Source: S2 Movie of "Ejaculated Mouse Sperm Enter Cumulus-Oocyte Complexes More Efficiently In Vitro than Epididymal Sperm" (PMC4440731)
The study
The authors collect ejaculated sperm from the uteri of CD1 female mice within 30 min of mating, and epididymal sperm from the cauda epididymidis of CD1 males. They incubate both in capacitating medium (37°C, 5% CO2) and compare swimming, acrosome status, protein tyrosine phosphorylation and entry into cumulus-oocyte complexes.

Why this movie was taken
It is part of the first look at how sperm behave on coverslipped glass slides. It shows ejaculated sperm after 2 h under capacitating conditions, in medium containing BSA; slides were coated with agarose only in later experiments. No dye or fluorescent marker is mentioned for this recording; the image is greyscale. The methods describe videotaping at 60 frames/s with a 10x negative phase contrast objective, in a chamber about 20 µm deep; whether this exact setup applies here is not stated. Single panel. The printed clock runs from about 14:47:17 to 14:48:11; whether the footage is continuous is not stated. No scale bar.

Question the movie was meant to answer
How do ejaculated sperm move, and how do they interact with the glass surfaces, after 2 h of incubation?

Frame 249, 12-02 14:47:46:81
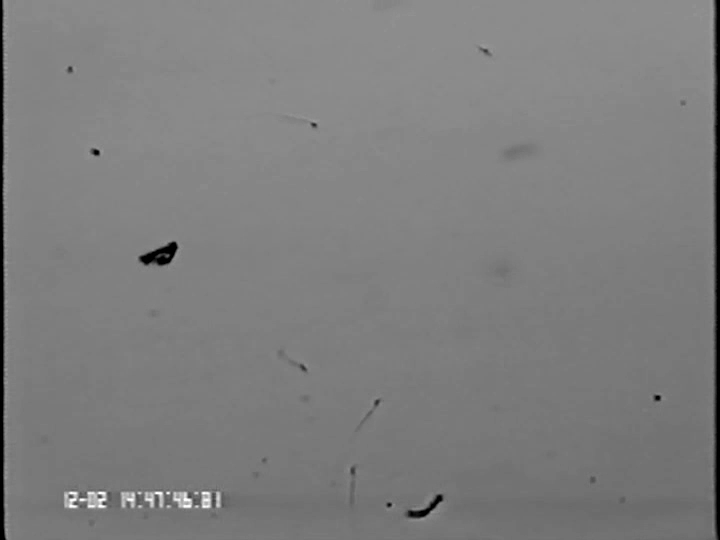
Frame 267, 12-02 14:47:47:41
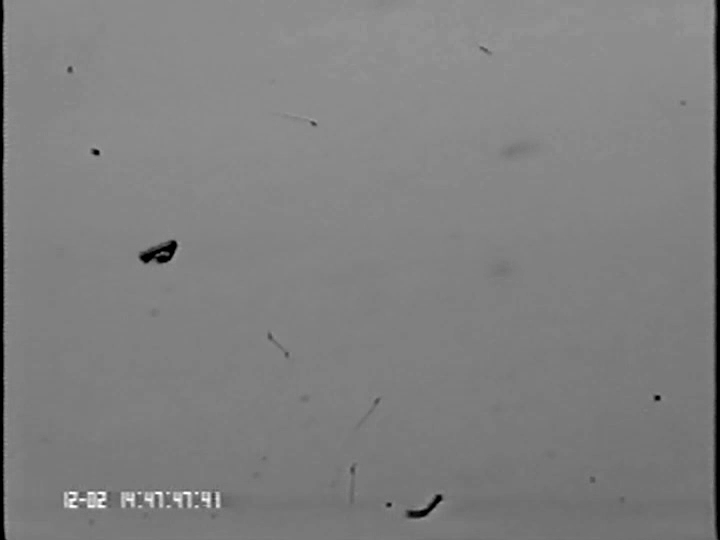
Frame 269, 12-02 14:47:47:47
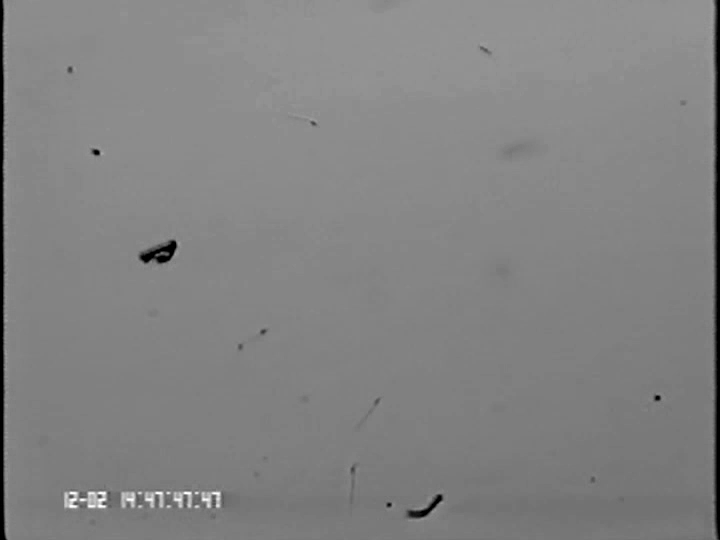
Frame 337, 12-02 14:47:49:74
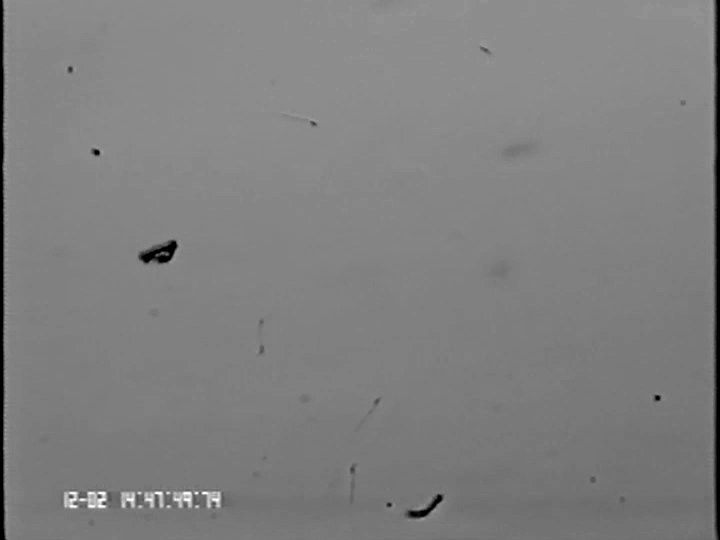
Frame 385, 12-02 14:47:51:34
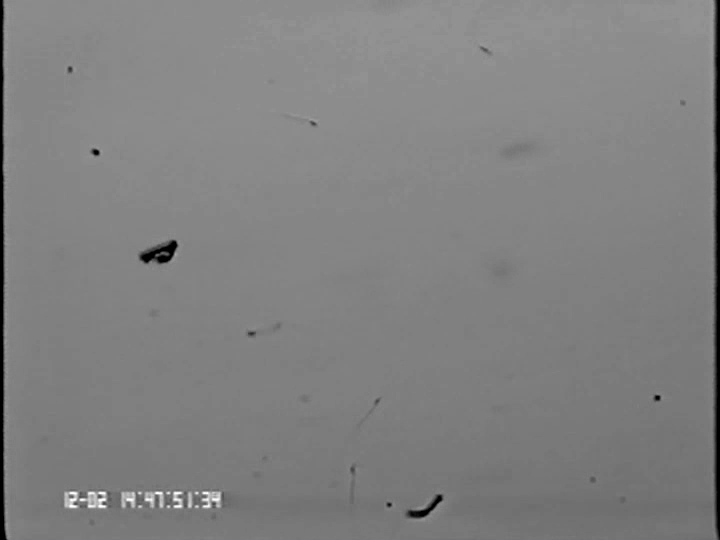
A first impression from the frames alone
Beating sperm grips and lets go of the glass repeatedly, so loss of sticking may be a change in hold time rather than an on/off switch. The frames show one motile cell whose dense end stays put for about 0.2 to 0.9 s while the rest keeps sweeping. It then leaves, loops and is held again. Followed over several seconds, the cell is neither permanently stuck nor simply free. Inference: uterine or seminal coat proteins may be partly lost or rearranged after 2 h with albumin, leaving bonds weak enough for the flagellum to break. Sticking counts from still images or short clips would miss this intermediate state. Mouse sperm are known to use hyperactivated bending to detach from oviduct epithelium, so release on glass could be a simple physical analogue. No release has a visible cause.

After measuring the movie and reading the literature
Sperm briefly grips and releases glass; already reported
One beating mouse sperm pauses with one end, probably its head, fixed on the slide five times for about 0.2 to 0.9 s and moves between pauses, which fits the brief repeated sticking that the source paper already describes for this movie.

The first reader's description holds for one cell. In the second field of S2 a vigorously beating sperm keeps its dense end nearly still five times, for 0.23, 0.30, 0.50, 0.20 and 0.90 s, while the rest sweeps (images). The held end is the darker of the two in 33 of 37 frames where both can be told apart, as expected for a head, and the other end swings widely. Windows of still and moving cell fall into two groups, with few between. Stage movement and repeated frames do not make these holds.

Some measurements weaken the picture. The end creeps by 6.7 px in the longest hold. All five sites lie within one body length, and two are only about 7 px apart, so 'held at new places' would be too strong. Between some holds the dark end jumps too far in a frame to be sure that head and tail were not exchanged, and in the two shortest holds its darkness is no firm guide (2 of 3 and 2 of 4 frames). My hold score also passes 51% of windows in the first field, where a head merely creeps. Contact itself cannot be seen.

Comparisons are few and mostly by eye. Three beating ejaculated sperm in one region of S1 hold for longer, and two shift place. One epididymal swimmer in S3 does not hold by eye, although one window of 13 comes close. No hold was seen in the few swimmers viewed on agarose in S4. Brief head sticking remains the best explanation for this cell, at about 80%.

The larger inference is untested. Bond strength, loss of coat proteins, a role for albumin, release by the flagellum, and a shortening of holds between 0 and 2 h all need many cells and conditions that these movies do not give.

The behaviour is not new. The paper says of this movie that sperm which broke free 'often repeatedly adhered briefly to the glass', and gives 74.8% adhering continuously or intermittently at the start and 40.9% strongly adherent at 2 h. Figs 1 to 3 add nothing on sticking. Babcock and colleagues had described epididymal mouse sperm that tether by the head, detach without an applied stimulus and sometimes reattach. Hyperactivation is known to release pig sperm from oviduct glycans. What is left is the rough duration of five holds in one sperm.

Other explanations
1. Tight turning or beating near the surface with no contact (~12%). For: image dims and sharpens as depth changes, the end creeps in the longest hold, field 1's creeping head also passes my hold score in 51% of windows, and an S3 swimmer reaches 2.8 px once, so the score alone does not prove contact. Against: 0.9 s of near-fixation while the tail direction changes by well over 90 deg. 
2. The tail end is held, or the two ends are confused (~8%). For: dark dots at both ends in several frames, large one-frame jumps between holds. Against: held end darker in 33 of 37 frames (14 of 14 in the longest hold); but only 2 of 3 and 2 of 4 in the two shortest. 
3. Repeated frames or stage movement: rejected as the cause of these five holds. 
4. Given contact, release by a change at the sperm surface or by rolling rather than by pulling: open, not separable here.

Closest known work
Nearest: PMC4440731 itself (opened): same movie, same behaviour in words; gives no durations. 
PMC4354980, Babcock 2014 (opened): epididymal mouse sperm in BSA media in 20 um chambers attach by the head, spin about the site, detach without an applied stimulus and sometimes reattach. Same kind of event; differs in sperm source, and it argues attachment changes at the surface may release sperm independently of hyperactivation. 
PMC9019019, Sharif 2022 (opened in passages): induced hyperactivation releases pig sperm from immobilised oviduct glycans; different species and bond. 
PMC6925244 and PMC9139440 seen in searches only. 
Left as new: only rough durations of five holds of one cell.

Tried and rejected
Automatic hold counts in S1, S3, S4 and S5: dominated by debris, immotile cells and drift, so no comparison of durations is claimed. Drift correction failed and was not repeated. Held-window score in other S2 fields: 51% in field 1, 21% in field 3, 0% in frames 157-184 of field 2; the field 1 value exceeds the tracked cell's 33% although that head creeps, so the score is not specific to contact. Steady one-way pivoting during holds, stated in my first report, is withdrawn as a claim: the tail angle drifts one way overall but jumps back and forth from frame to frame.

